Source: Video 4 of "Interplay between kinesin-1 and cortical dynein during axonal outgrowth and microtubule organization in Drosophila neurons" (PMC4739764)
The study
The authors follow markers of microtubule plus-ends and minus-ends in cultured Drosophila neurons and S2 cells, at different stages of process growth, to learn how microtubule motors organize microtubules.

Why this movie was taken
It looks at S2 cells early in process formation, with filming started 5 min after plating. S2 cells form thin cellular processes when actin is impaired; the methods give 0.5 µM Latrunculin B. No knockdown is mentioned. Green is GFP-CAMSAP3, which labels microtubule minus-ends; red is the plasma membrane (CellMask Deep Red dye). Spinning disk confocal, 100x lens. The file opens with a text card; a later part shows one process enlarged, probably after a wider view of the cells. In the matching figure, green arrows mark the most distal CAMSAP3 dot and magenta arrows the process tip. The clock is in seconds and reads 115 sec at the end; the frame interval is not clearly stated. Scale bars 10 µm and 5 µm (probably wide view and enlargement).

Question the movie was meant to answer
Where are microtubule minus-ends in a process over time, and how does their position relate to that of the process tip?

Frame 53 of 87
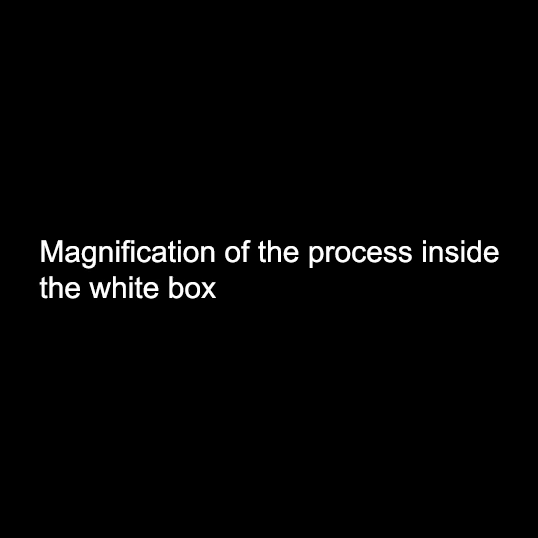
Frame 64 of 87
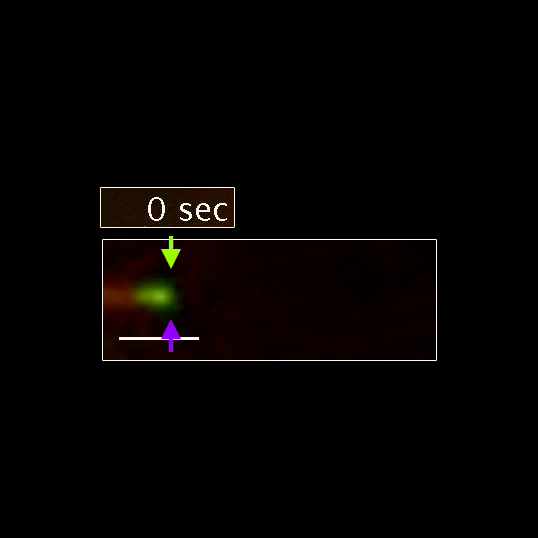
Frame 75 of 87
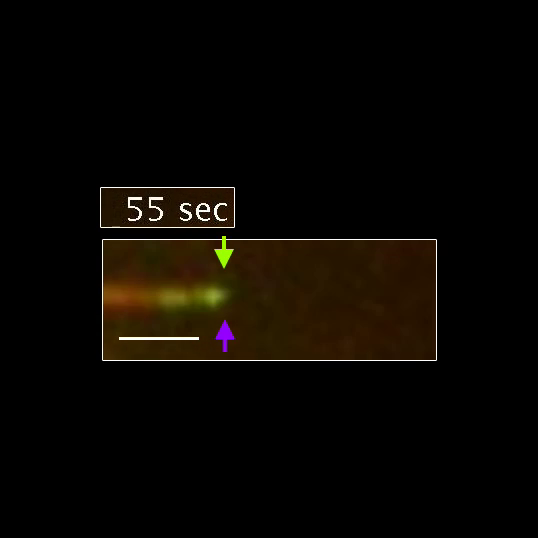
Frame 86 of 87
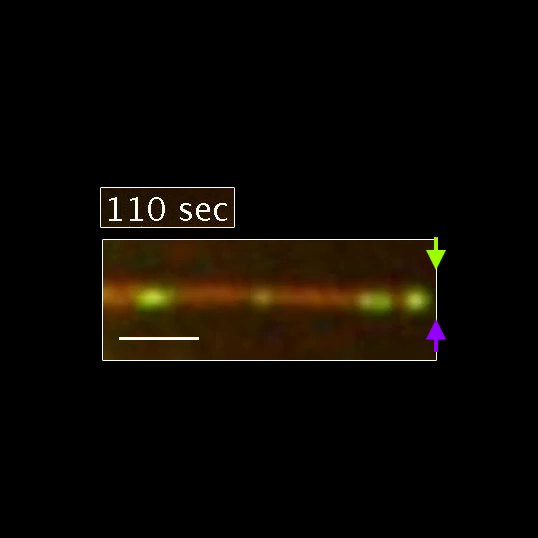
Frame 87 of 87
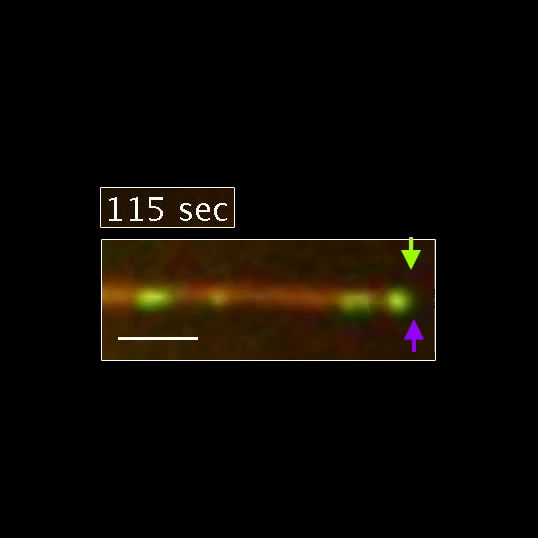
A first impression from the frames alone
Minus-ends that had clustered in one shaft part and move at different speeds. Frames: the leading dot runs outward about 3.5 µm with the tip from 90 to 110 sec (wide-view bar taken as 10 µm) while the bright rear dot barely moves, so their spacing more than doubles. The single front signal also splits, leaving weaker dots behind. At 85 sec, by contrast, rear dot and tip slipped back together. Inference: neighbouring microtubules switch between linked and independent motion, as if crosslinks or motors engage and release one by one. A single rigid bundle being pushed would not do this. The split is clear; continuity of the weaker dots is not.

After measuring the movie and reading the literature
Minus-end dots in one process move separately
In a growing fly-cell process, the microtubule-end marker at the tip ran outward about 3 µm in 15 seconds while a second bright marker behind it stayed almost still, and similar separate movement was clear in 3 of 5 processes of this one film that could be tested.

What cannot be tested comes first. The movie has no tubulin label, no lattice marks and no motor or crosslinker depletion, and it samples every 5 s. It can show that minus-end markers part; it cannot show why.

They do part. In the boxed process the leading CAMSAP3 dot and the tip advance at about 0.20 µm/s from 95 to 110 s while the bright rear dot creeps at 0.013 µm/s. Their spacing grows from 2.3 µm at 90 s to 5.6 µm at 110 s. Cell-body drift is at most half a pixel, and the event is seen in both the enlargement and the wide view. Nor is it confined to the end of the film: the gap already ranged over 1.8-4.1 µm in the first 70 s, with uncorrelated steps.

Of seven processes traced in this single field, five allow a front dot to be compared with a shaft dot. Three clearly part (box, left, top-left). One is ambiguous because peaks change identity (right). One speaks against: in the bottom process the two distal dots keep about 0.8 µm spacing in 23 of 25 frames while moving over about 2.8 µm. I do not take that pair as proof of crosslinking. The frames were chosen by spacing, evenly spaced beads appear late, and CAMSAP3 can decorate a stretch of one microtubule.

Two parts of the first reading need narrowing. The 85 s slip is shared in direction but unequal, and the next step is opposite. The front signal splits at 100 s, but the second dot is not abandoned: it falls 1.7 µm behind and is 0.75 µm behind by 110 s. A newcomer overtaking between frames would look the same.

The simplest account is that several minus-end-out microtubules or small groups share a process and slide separately. One rigid bundle is rejected for the three parting processes. Kinesin-1 drive and links that release one by one are inference.

No other movie opened can test it (0 of 5). The source paper shows the dots in Fig 1C, has multi-track kymographs in Fig 1E and states that minus-ends are scattered along shafts, but it plots only the most distal dot. Sliding by kinesin-1 in S2 cells is known, and a bundle simulation has both collective and back-and-forth filaments. What is left as new is a measured spacing change: a modest case of known sliding. As a side note, the enlargement bar disagrees with the wide bar, so Fig 1D's 15 µm travel may be about threefold too large (inference).

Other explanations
1. One rigid bundle pushed from behind. Against: 2.4-fold gap change and opposite motion at 85-90 s. Rejected for the box, top-left and left processes; not rejected for the distal pair in 'bottom'. 0.03 for the box.
2. Drift, tilt, rescaling or splicing. Against: drift at most 0.5 px, two views agree; contrast changes are at other frames. Tilt was not measured. 0.04.
3. Rear dot is CAMSAP3 on something other than a free minus-end. It moved before 95 s, so it is not a fixed structure, but there is no tubulin channel. 0.1.
4. Several CAMSAP3 patches on one microtubule. Rejected for front versus rear in the box; open for the constant pair in 'bottom'.
5. Minus-end growth carries the front dot. 0.2 µm/s is too fast for a CAMSAP-bound end (established knowledge, not tested here). 0.03.
6. Dot identities swap between 5 s frames. Open for the middle and weak dots and for 'right'. It would still mean separate motion but remove the 'cluster splits' story. 0.35 for the split.

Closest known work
Nearest: PMC4739764 (source, opened). Same movie and marker; minus-ends at and leaving the tip, scattered minus-ends in shafts, bidirectional sliding in neurons. Left as new: only the measured spacing changes between front and shaft dots.
PMC4639704 (opened, passages; simulation): most filaments in a motor-linked bundle move as one mass at the growth velocity while some go back and forth. Same: both kinds of motion. Differs: theory.
PMC7021487 (opened, passages): kinesin-1 slides microtubules in S2 cells and Pavarotti inhibits it, by photoconverted tubulin. Differs: no minus-end dots within processes.
PMC4838857 (abstract only): centralspindlin bundles and moves microtubules. Jolly 2010, Barlan 2013 and Del Castillo 2015, cited there, were not found in the open search, so a closer precedent may exist.

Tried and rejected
Drift: rejected, at most 0.5 px. Duplicate frames: wide view only, dropped. 'tip50' readout caught on the drawn box edge (constant 140) and discarded; the peak at 56.5 px is the same box edge. Neighbour: no usable signal before about 60 s and only one tracked dot, so no longer counted as a repeat. tl2: unstable peaks, not counted. Right: peaks change identity, counted as ambiguous. Fixed spacing in 'bottom' as proof of linkage: withdrawn, because the selection builds in the correlation and a stretch or image effect is open; gaps in other processes show no sharp peak at 0.83 µm. Signal conservation at the split: inconclusive. FWHM partly caught arrow pixels, so dot width is a rough scale check only. A check failed on syntax, rerun as 26. Video 3, unexamined in the first draft, shows a flat EB1/CAMSAP3 cell and cannot test this.

